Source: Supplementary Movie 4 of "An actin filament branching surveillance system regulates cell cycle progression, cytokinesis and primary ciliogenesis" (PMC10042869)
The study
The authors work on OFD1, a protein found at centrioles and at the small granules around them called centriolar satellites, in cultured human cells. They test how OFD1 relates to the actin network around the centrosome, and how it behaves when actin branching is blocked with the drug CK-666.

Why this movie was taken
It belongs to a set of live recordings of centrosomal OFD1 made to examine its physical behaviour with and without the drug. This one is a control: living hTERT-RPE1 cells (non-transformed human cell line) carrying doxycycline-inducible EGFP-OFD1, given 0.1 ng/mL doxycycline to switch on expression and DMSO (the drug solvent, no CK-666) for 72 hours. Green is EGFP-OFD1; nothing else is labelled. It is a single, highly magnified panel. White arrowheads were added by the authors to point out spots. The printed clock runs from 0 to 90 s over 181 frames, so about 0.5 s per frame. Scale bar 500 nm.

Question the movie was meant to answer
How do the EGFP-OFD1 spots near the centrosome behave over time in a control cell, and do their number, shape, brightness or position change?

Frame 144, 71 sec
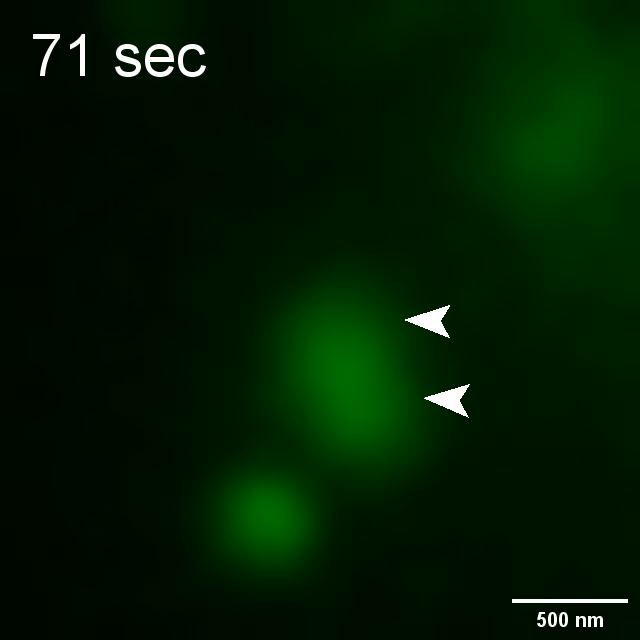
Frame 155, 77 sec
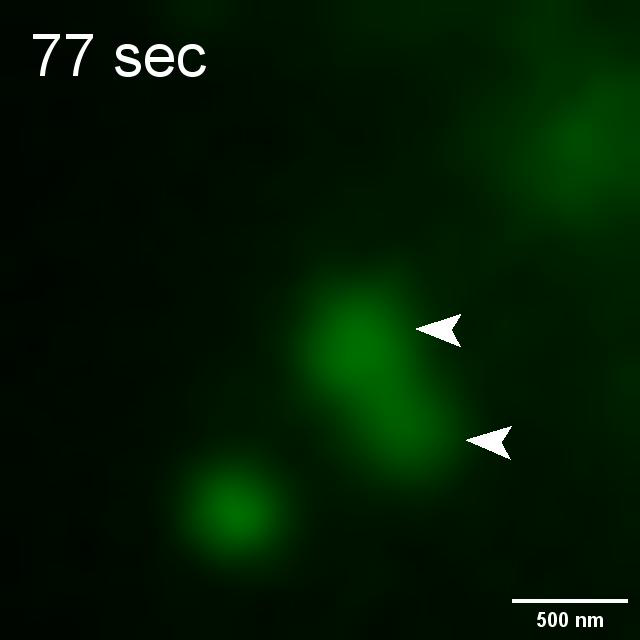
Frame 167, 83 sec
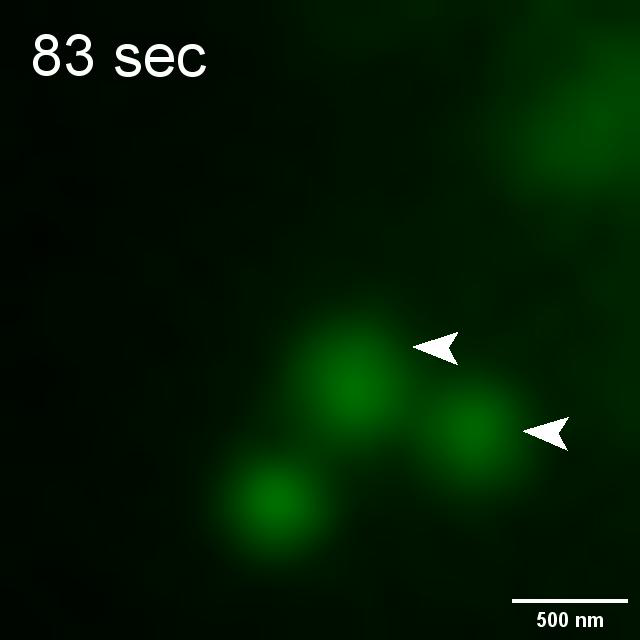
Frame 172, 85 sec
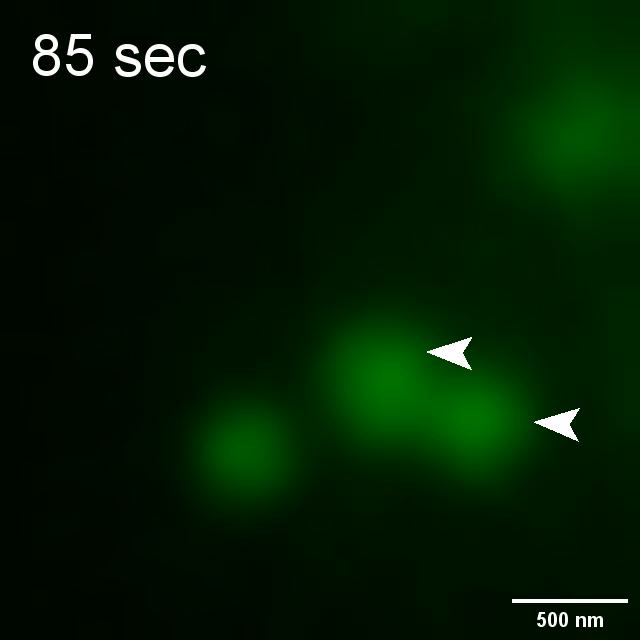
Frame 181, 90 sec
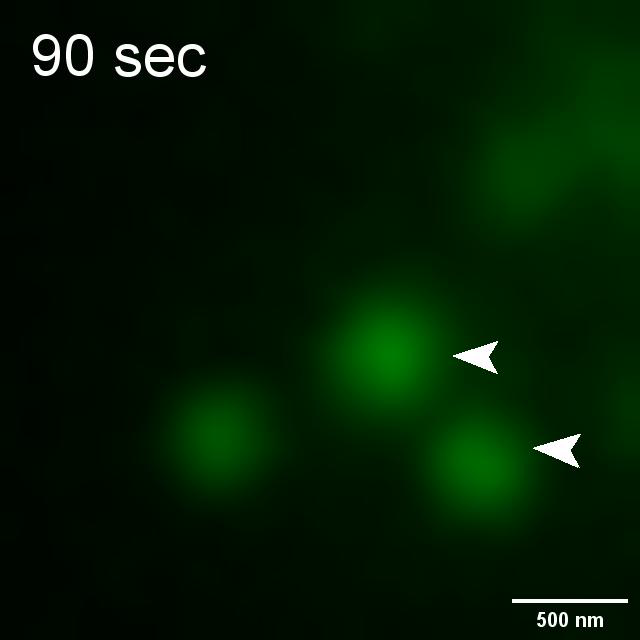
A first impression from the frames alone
The neighbour and the smaller body move steadily apart around the larger body while the pair opens. Seen, rough estimates from the contact sheets: after the neighbour arrives at 66 s, its distance to the smaller lobe is about 0.6 µm until 74 s. It then widens almost steadily to about 0.85 µm at 77-83 s and about 1.1 µm by 90 s. The smaller lobe swings to one side of the larger body while the neighbour's bearing swings to the other, so the angle between them opens from roughly 30-50° to over 100°. The notes follow each spot against the larger body and miss this trend, which is more persistent than the reversing motions elsewhere. Inference: the two outer bodies could be pulled along different filaments, pushed apart by something growing or crowded between them, or pivoting independently on a common hub.

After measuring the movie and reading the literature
Three granules spread apart, probably by ordinary jostling
In one untreated cell, a granule splitting off a larger one ended up almost twice as far from a third granule within 24 seconds, but the gap grew in two short jumps, and granules nearby moved as far both together and apart at other times.

What caused this movement is untested: no filament is labelled, there is one triplet, and no depth information. What can be judged is whether the movement needs a special cause.

Centriolar satellites are protein granules that jostle around the centrosome and occasionally run along microtubules. In this control cell the authors marked a bright EGFP-OFD1 body dividing. The first reader noticed that an unmarked neighbour and the smaller daughter end up on opposite sides of the larger body.

The geometry is real. Fitted centres put the outer two 0.62 µm apart at 66 s and 1.02-1.19 µm apart after 84.5 s, while the angle opens from 38° to 141°. It is not steady. The distance rests, jumps 270 nm in 2.5 s, rests, then jumps 170 nm in 1.5 s, and the angle closes again to 104°. The smaller daughter supplies about four fifths of the change, and the two granules' outward steps are unrelated, which speaks against anything pushing both apart.

Undirected diffusion reaches the final distance in 8-14% of simulations, before allowing for a window picked by eye. The same neighbour also made large moves towards and away from the body: +620 nm in 7.5 s from frame 44 and -753 nm over 22.5 s from frame 103. Wide excursions are therefore normal for this granule.

Some evidence leans the other way. Mean squared displacement grows slightly faster than diffusion (exponent 1.2-1.3). Two short runs are straight. Just before the window the neighbour hopped 257 nm in one frame, about 0.51 µm/s, which is fast enough for a motor, unless depth or timing explains it. I first overlooked that hop and have raised the motor-pull rival to 25%.

Of four triplets measured, one shows distance and angle opening together. Two others, one earlier in this movie and one in the fusion control, open by 0.5-0.7 µm with little angle change; the CK-666 triplet does not open. With one cell per condition this says nothing about the drug.

The paper prints the event as fission in Fig. 2b and in Response Figs 4 and 9b, without mentioning the neighbour. Tracking in the same cell line already describes mostly diffusive satellites, 124 of 144, with persistence near 0.2, a directed minority, and splitting (PMC6776500). Here persistence is 0.08-0.31.

I conclude that this is most likely ordinary granule wandering around one splitting event, about 65%. What remains new is only the measured shape change of a single triplet.

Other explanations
1. Brief motor or filament pulls on single granules, about 25%. For: smaller body moves 272 nm in frames 149-158, persistence 0.64; neighbour's run in 167-171 has persistence 0.96. Before the window the neighbour moves 257 nm between frames 130 and 131 (about 0.51 µm/s) and 164-168 nm per frame at 48-50 (about 0.33 µm/s) (seen). The 0.51 µm/s hop reaches the >0.5 µm/s published for microtubule runs, though it comes with a brightness rise from 69 to 99, so depth change or a missed interval is possible. Against: within frames 134-181 no step exceeds about 0.28 µm/s; runs were picked afterwards.
2. Growth or crowding between the outer bodies, about 2%. Against: uncorrelated outward steps, jumps at different times; larger body comes within 0.53 µm of the neighbour at frame 168.
3. Pivot on a common hub, about 3%. Larger and smaller bodies share steps (r about 0.5; fit cross-talk possible), the neighbour does not (r -0.17 to 0.20); its distance to the larger body ranges 0.53-0.96 µm.
4. Projection of a tilting triplet, about 5%. Neighbour peak falls from about 93 to 73 after frame 168; untested without z.
Stage drift cancels in relative distances; no saturation or repeated frames. The lobes overlap before about 74 s, when angle is least certain.

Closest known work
PMC6776500 (opened, passages), nearest: GFP-CCDC66 satellites, RPE1 cells, 0.375 s frames. 124 of 144 diffusive, persistence peak 0.2, displacement 0.54 µm, mean speed 0.27 µm/s; 20 of 144 make directed runs, with instant speeds above 0.5 µm/s; fusion and splitting between satellites described. Same: cell line, time scale, displacement, persistence, splitting. Differs: other label; no three-body geometry. Left as new: only the measured geometry of one triplet.
PMC5219025 (opened, passages): review; satellites move continuously, partly by dynein, and movement close to centrosomes is poorly understood.
PMC10042869 (source, opened, passages): reports the fission, not the neighbour.
Searches gave no paper on satellite triplets opening.

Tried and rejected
Withdrawn from my first version: 'no other window reached 550 nm' and 'no other spot opens'. The narrow-gate tracks lost the neighbour at its hop after frame 130 and held stale fusion-movie positions; a check replaces the former. The wide-gate tracker merged spots in the fusion movie and hopped to a dim spot in the main movie (frames 54-63), so its distances and angles are not used.
Fusion-movie fit (rms 7.8) swaps identities: the right spot is wrong from about frame 81 and the lower body is unreliable around 121, so only frames 1-61 are used for the right spot. The whole-movie extremes printed there are not used.
CK-666 fit: a check returned nothing; the coarser rerun swaps signal between centre and tail from about frame 53, so its angle range is approximate.
A check failed on a missing module. A check output was cut before its fusion part, rerun in a check.
Mutual repulsion tested and rejected. With 47 steps a non-significant null does not prove random motion.

